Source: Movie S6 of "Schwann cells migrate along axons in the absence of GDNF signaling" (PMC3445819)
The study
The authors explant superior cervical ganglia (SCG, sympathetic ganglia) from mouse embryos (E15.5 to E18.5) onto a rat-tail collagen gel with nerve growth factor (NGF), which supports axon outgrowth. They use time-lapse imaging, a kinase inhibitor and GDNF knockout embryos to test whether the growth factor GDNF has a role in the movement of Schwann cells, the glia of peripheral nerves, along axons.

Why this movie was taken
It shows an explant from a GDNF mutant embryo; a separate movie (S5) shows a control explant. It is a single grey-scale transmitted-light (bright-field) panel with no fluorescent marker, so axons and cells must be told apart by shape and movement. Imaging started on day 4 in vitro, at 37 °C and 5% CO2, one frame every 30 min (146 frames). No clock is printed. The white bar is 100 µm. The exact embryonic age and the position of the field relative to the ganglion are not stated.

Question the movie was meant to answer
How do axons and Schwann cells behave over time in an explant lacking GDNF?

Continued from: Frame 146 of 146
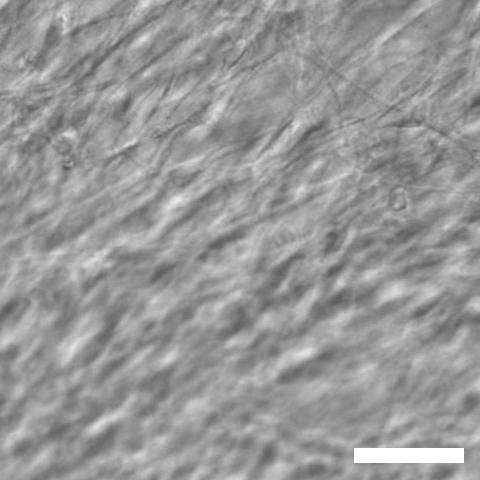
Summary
Sympathetic neurons in this GDNF-null explant keep an extensive axon network for 72.5 h, presumably supported by the NGF supplied. Elongated cells, probably Schwann cells, use the axons as tracks and alternate between compact and stretched forms. The clearest outward runs are early: about 90 µm (2 to 4.5 h), about 100 µm (2.5 to 6.5 h), about 80 µm (12.5 to 14 h), about 60 µm (20 to 21.5 h) and about 80 µm (22 to 23.5 h, behind a visible leading process). A slower advance of about 45 µm follows (28.5 to 31.5 h). Coarse, aligned, cell-like relief spreads outward over the open meshes: the centre fills by about 12 h, the outer network by about 20 to 24 h, and little is added afterwards. After about 50 h the tissue changes progressively less per half hour.

Cells divide repeatedly. The best sequences are at 34.5 to 35.5 h, 44 to 44.5 h and 58 to 59 h, when a brief sphere gives two similar bodies. The sphere of 14.5 to 16.5 h also splits evenly, but a dense, unspread body stays at the spot for hours, so it may have died. Axons bundle, separate and bend, probably through adhesion and cell traction.

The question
The movie answers the question partly. Without GDNF, axons persist, and axon-associated cells migrate, fill the network, change shape and divide. Frames 5 to 14, 26 to 29, 41 to 48 and 58 to 64 show directed advances. Frames 70 to 72, 89 to 90 and 117 to 119 show probable divisions; frames 34 to 51 show a split followed by a dense remnant. GDNF is therefore not absolutely required for motility, proliferation or axon maintenance here.

The movie cannot show whether migration is slower, less directed or less frequent than normal. The one control movie also contains rounding cells and also quietens late, so neither is peculiar to the mutant. It views a different field that holds many cells from the start on its inner side, so cell numbers cannot be compared. Schwann cell identity is unproven here, although cells migrating on axons in wild-type explants of this kind are S100-positive (PMC3241675). Gaps of 30 min and blur break many tracks.

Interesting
1. Migration and division continue although GDNF attracts Schwann cells through GFRα1, NCAM and Fyn in other assays (PMC7529620). Axonal neuregulin-1 type III, needed for glia to colonise these axons (PMC3241675), might compensate. ErbB inhibition in mutant and control explants, with Sox10 reporter imaging and EdU, would test this. Confidence that cells divide is good; confidence in the compensating signal is low.

2. Cells may mechanically remodel the axon network. The crossing fibre repeatedly bends and straightens between about 44 and 65.5 h, near cells that withdraw, round up or divide. I am moderately confident that tension changes, but less sure that cells cause it. Laser cutting of single fibres, or local removal of cells, with faster imaging would help.

3. Traceable runs become rare once the network is filled, and the whole field then quietens. The control quietens too, which favours crowding, cell contact or maturation over loss of GDNF. Confidence is moderate, because there is one field of each genotype and blur also hides runs. Sparse fluorescent labelling, three-dimensional tracking in matched fields and late GDNF addition could separate these.

